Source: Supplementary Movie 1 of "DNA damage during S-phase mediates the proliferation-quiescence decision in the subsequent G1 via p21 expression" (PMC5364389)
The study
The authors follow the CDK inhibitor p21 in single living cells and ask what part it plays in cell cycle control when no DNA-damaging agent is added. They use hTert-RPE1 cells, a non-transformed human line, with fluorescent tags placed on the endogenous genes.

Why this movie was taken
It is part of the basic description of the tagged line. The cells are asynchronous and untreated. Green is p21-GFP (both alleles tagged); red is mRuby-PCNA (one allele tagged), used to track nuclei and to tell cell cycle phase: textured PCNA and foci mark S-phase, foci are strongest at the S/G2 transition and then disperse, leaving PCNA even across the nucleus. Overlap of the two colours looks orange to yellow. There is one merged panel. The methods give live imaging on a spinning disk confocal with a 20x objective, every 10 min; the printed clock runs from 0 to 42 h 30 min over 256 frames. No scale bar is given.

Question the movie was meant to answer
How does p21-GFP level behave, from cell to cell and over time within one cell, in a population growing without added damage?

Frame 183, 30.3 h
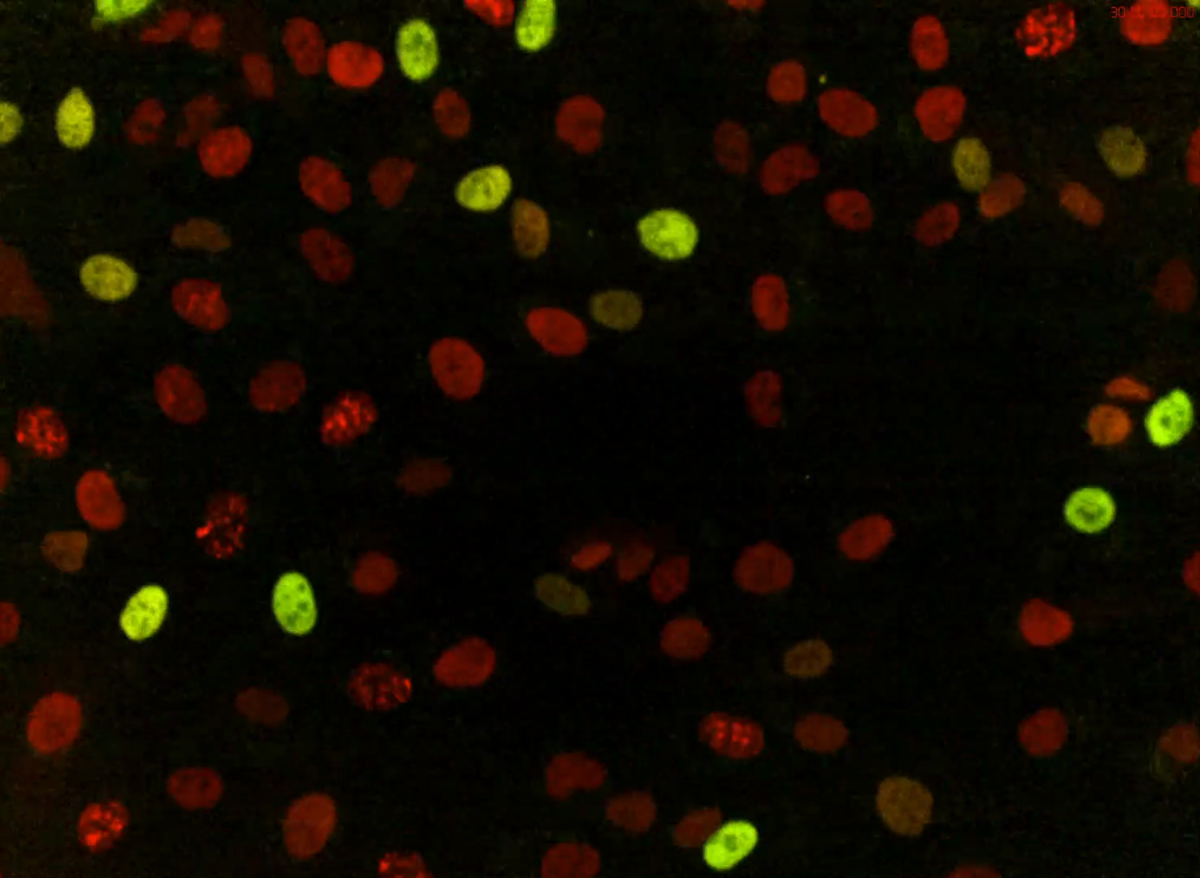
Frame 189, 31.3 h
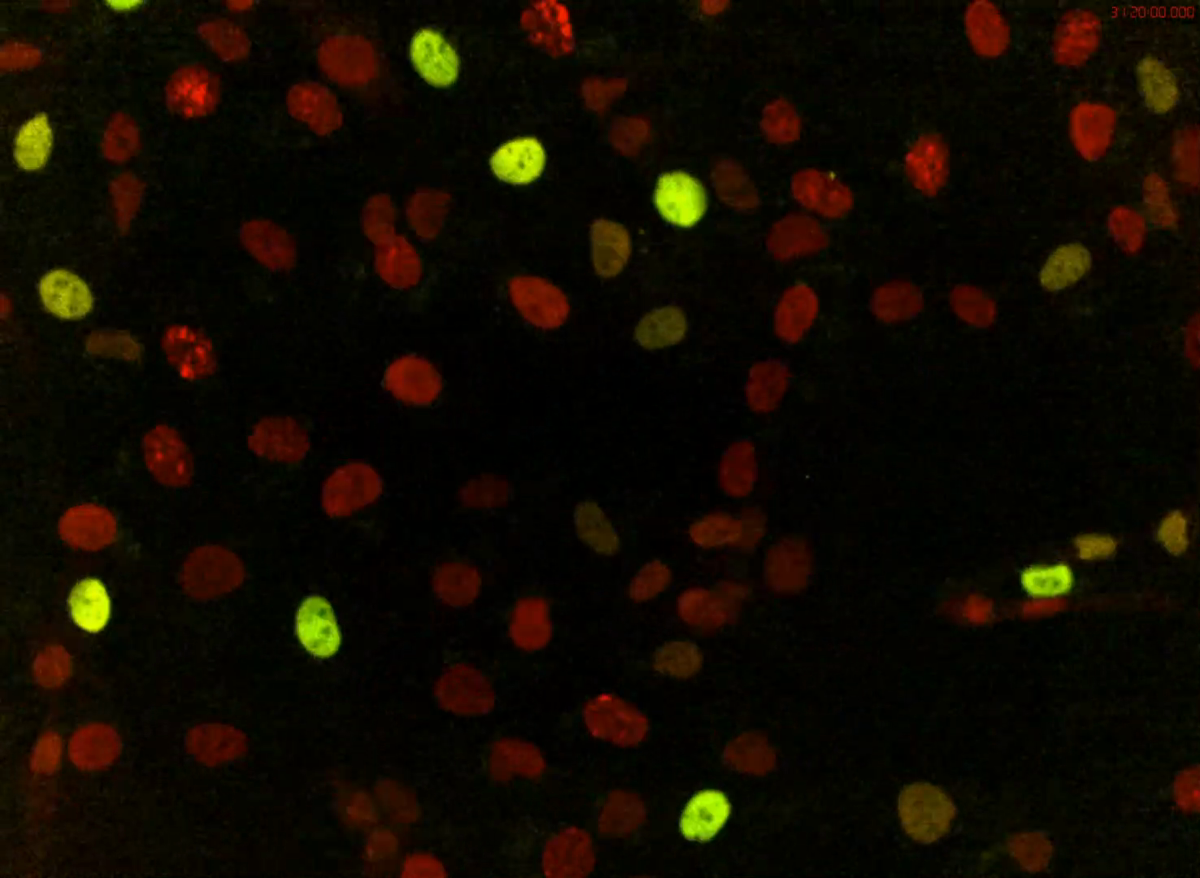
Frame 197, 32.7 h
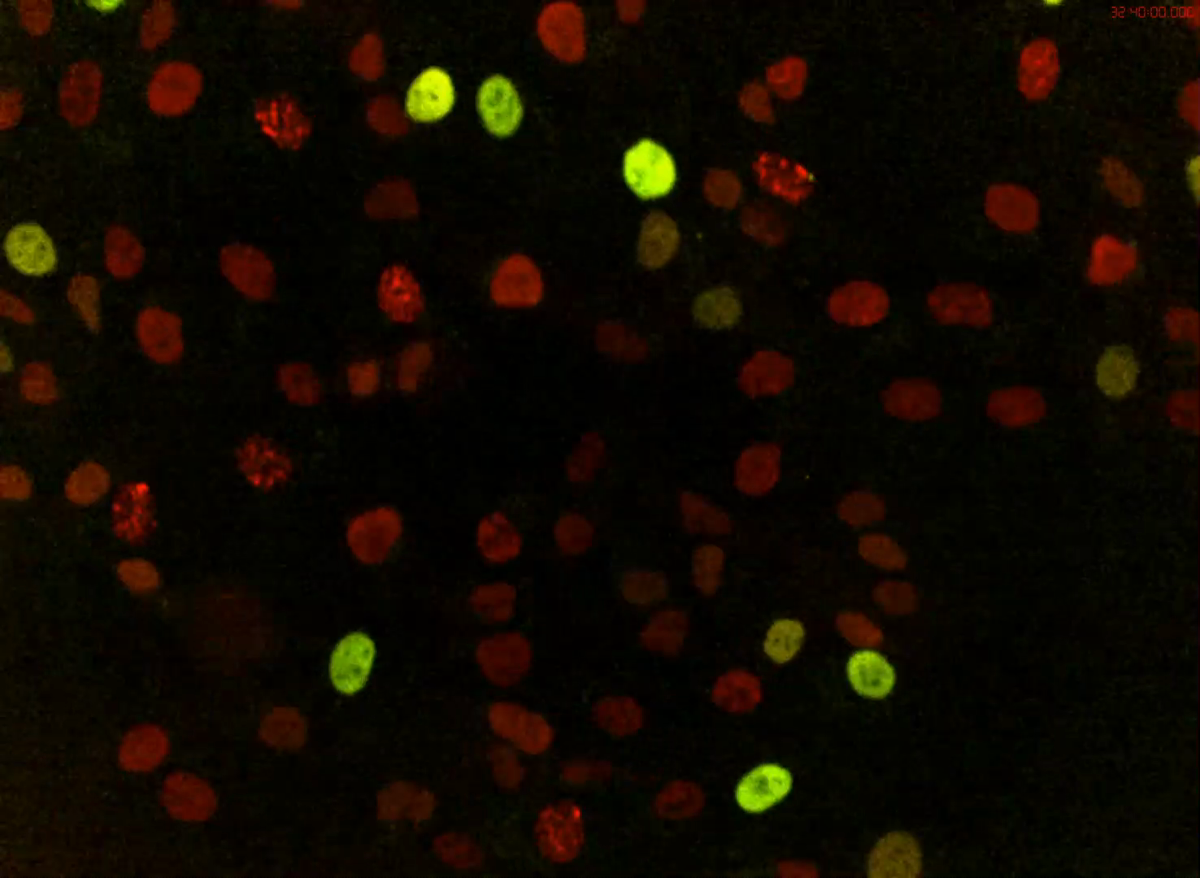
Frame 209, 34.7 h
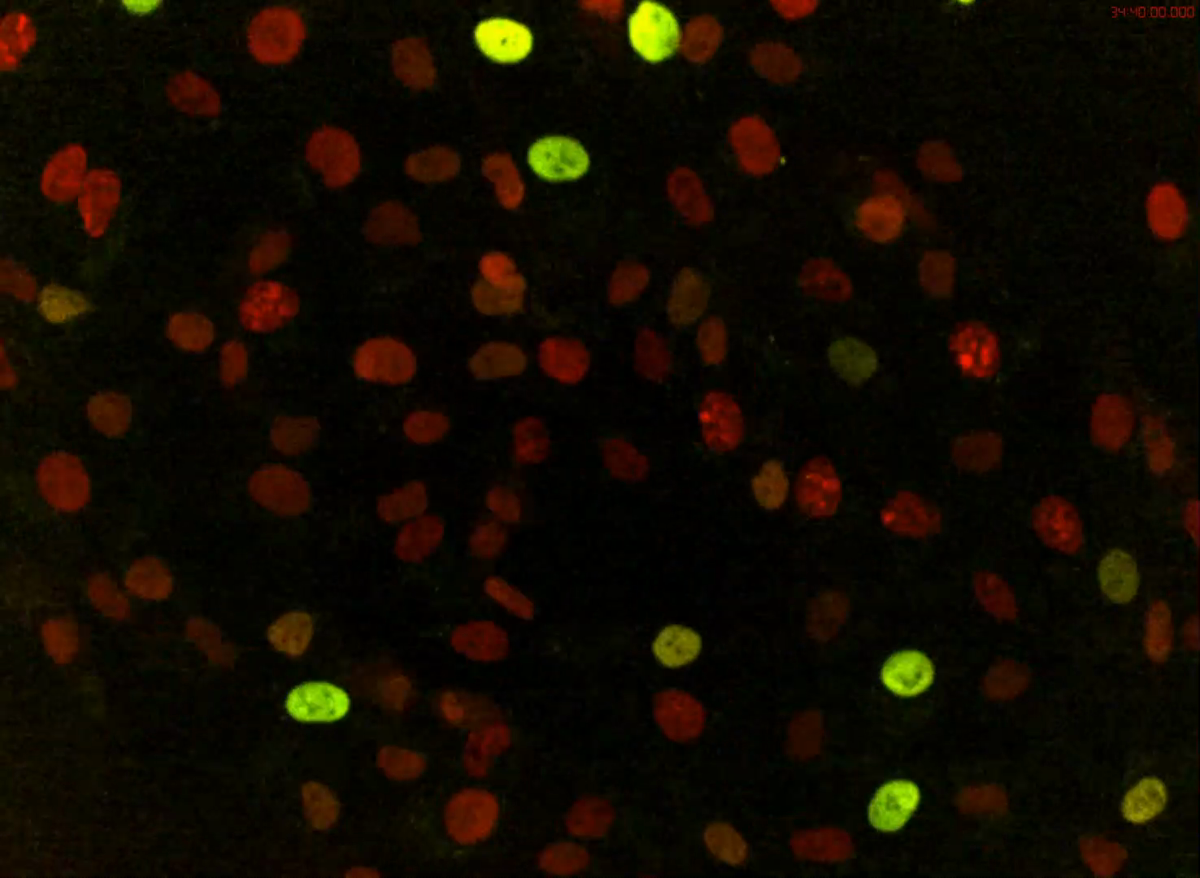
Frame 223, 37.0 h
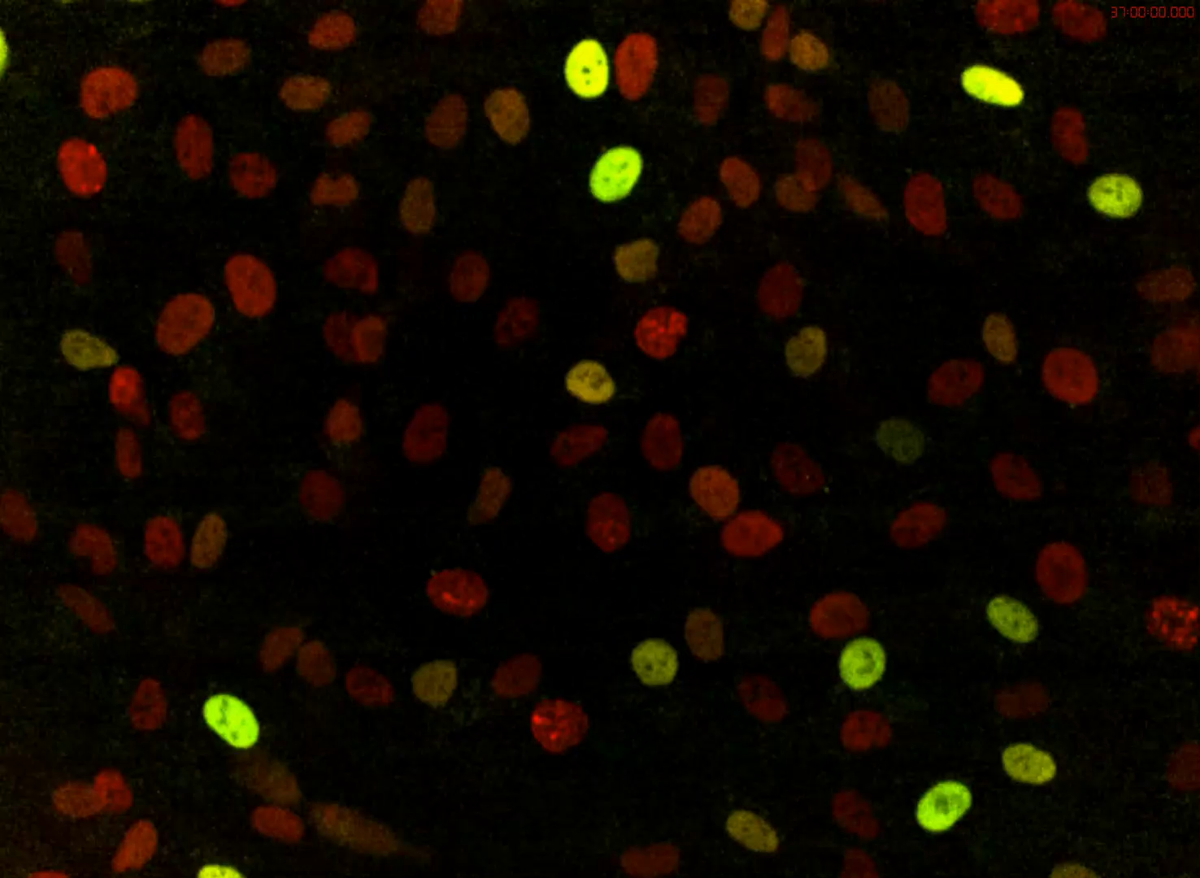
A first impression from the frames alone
Both daughters of a p21-low mother apparently become p21-rich, about an hour apart. Seen: the mother loses its foci near 30.3 h, stays even and p21-low, and divides. Two small PCNA-rich, p21-low nuclei lie together at 34.0 h. The central one is distinctly p21-positive by 37.0 h. The other, followed by position through the sheets, is weaker at 36.3-37.0 h, clearly positive by 38.5-40.0 h, and both are p21-rich at 42.5 h. The notes treated these as separate cells. Inference: if they are sisters, the shared fate was set by something from the mother not visible as p21, such as unresolved replication lesions, active p53 or p21 mRNA. The differing timing would reflect unequal partition or noise. Known from other work: damage or p53 activity in a mother can raise p21 in daughters. New here is concordance with no detectable maternal p21 and staggered onset. Weak point: the sister link between 35.2 and 36.3 h rests on sparse frames.

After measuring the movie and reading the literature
Twin daughters both switch on p21, staggered
One dividing cell with a small pre-division rise in the arrest protein p21 gives two daughters that both build it up to about the same high level, the second 40 to 100 minutes after the first; the paper already counts and explains such 'twin arrests'.

Some needed tests cannot be run here. There is no damage, p53 or mRNA reporter, so the cause in this family is inferred, and the movie ends about nine hours after division, short of the paper's ten-hour rule for arrest.

What is seen is one family. The first reader suspected that two p21-rich nuclei late in the movie are sisters born to a p21-low mother, and they are. The mother ends S phase at about 30.3 h and divides near 33 h. Both daughters can be followed without a gap to the last frame, by eye and by an independent tracker that agree at every checked point. They start nearly equal (18 and 19 display units). The lower climbs first, the upper follows 0.7 to 1.7 h later depending on threshold, and both end at about the same level.

The premise of an invisible maternal signal does not hold for this mother. Her green signal rises from about 5 in S phase to about 17 in late G2, above S-phase nuclei of equal red brightness (median 9.8, 95th percentile 12), and third of 20 mothers I measured.

Other divisions caution against a simple rule. Of 10 with both daughters followed for six hours, 1 is twin-high (this one), 1 gives one high and one low daughter, and 1 splits at an intermediate level. The single-high pair came from a mother at the floor (5), so maternal p21 protein is not required for a high daughter. The neighbouring mother also gave one higher and one low daughter. Sister levels agree strongly within an hour of birth and only weakly later, in a small sample with tracking errors.

In the DMSO movie one pair rises almost together. Frame-by-frame viewing shows they are probably sisters born at frame 73, though one is hidden against another nucleus for several frames, so I no longer call that pair proven. In Movie 4 only the daughter with 53BP1 foci becomes p21-high.

The source paper already reports the phenomenon: sister p21 correlation 0.81, 16% twin arrests against under 4.4% by chance, 14% single arrests, and the conclusion that conditions leading to arrest are often inherited by both daughters. Fig. 1g shows only modest G2 p21 in mothers of twin arrests, Fig. 1f varied rise times, and Fig. 3e loosely related sister 53BP1 focus times. A lag of about an hour fits that scatter; this step is inference, since foci and p21 were not timed together in sisters.

The likeliest account (0.75) is an inherited p53-p21 response amplified separately in each daughter. The onset lag is the only unplotted part, and one family cannot make it a result.

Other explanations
1. Two independent G1 events falling in sisters by chance. For: in my curated pairs sister levels match at 0.5-1 h (symmetrised rho 0.87, 0.74, n=20) but not significantly at 2-3 h (0.10, 0.29) or 4 h (0.39, p=0.07, n=14), nor at 5-6 h (-0.03, 0.14); split pairs exist. Against: the paper's larger count. Probability 0.13.
2. A maternal factor other than p21 protein (p21 mRNA, active p53), as the reader proposed. Against 'no detectable maternal p21': it is detectable and upper-range here. An added contribution is possible and untestable in this movie. Probability 0.08.
3. Shared local environment. Against: the sisters separate and pass among p21-low neighbours. Probability 0.03.
4. Tracking mistake. Against: eye and tracker agree at every anchor. Probability 0.01.
Cause of stagger: random timing of signalling versus unequal partition cannot be separated; p21 at birth is near equal (18, 19), so unequal p21 protein itself is unlikely.

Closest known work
PMC5364389 (source, opened): nearest. Same cells and same phenomenon, counted as twin arrest with a sister correlation; only the p21 onset lag between sisters is left unplotted. PMC12176655 (opened, passages): sister heterogeneity in 53BP1, p53, p21 and S-phase onset, increased after replication stress; p21 is an end-point stain, mainly U-2 OS. PMC10359942 (not opened, abstract): p21 from the mother's G2/M sets daughter fate under glucose withdrawal; different trigger. PMC10673849 (not opened, abstract): reanalysis of published p53/p21 single-cell data.

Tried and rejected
Linking with a 26 px limit broke most tracks; 60 px used. Automatic divisions: 40 candidates, 20 kept by eye. Sister concordance beyond 1 h was not significant by rank correlation; the pairwise log-difference test gave p=0.03 at 4 h and 0.05 at 6 h. Track swaps and few p21-high pairs make this weak against the paper's R=0.81. 'No detectable maternal p21' was tested and rejected for this mother. My first reading of Movie 2 (division at frame 83, mother rising 5 to 15, proven twins) was wrong and is withdrawn. The r=0.97 between that pair's curves is not used, since both simply rise together. Movies 3 and 5 (Nutlin, Cdt2 siRNA) were not opened because both perturb p21 directly.

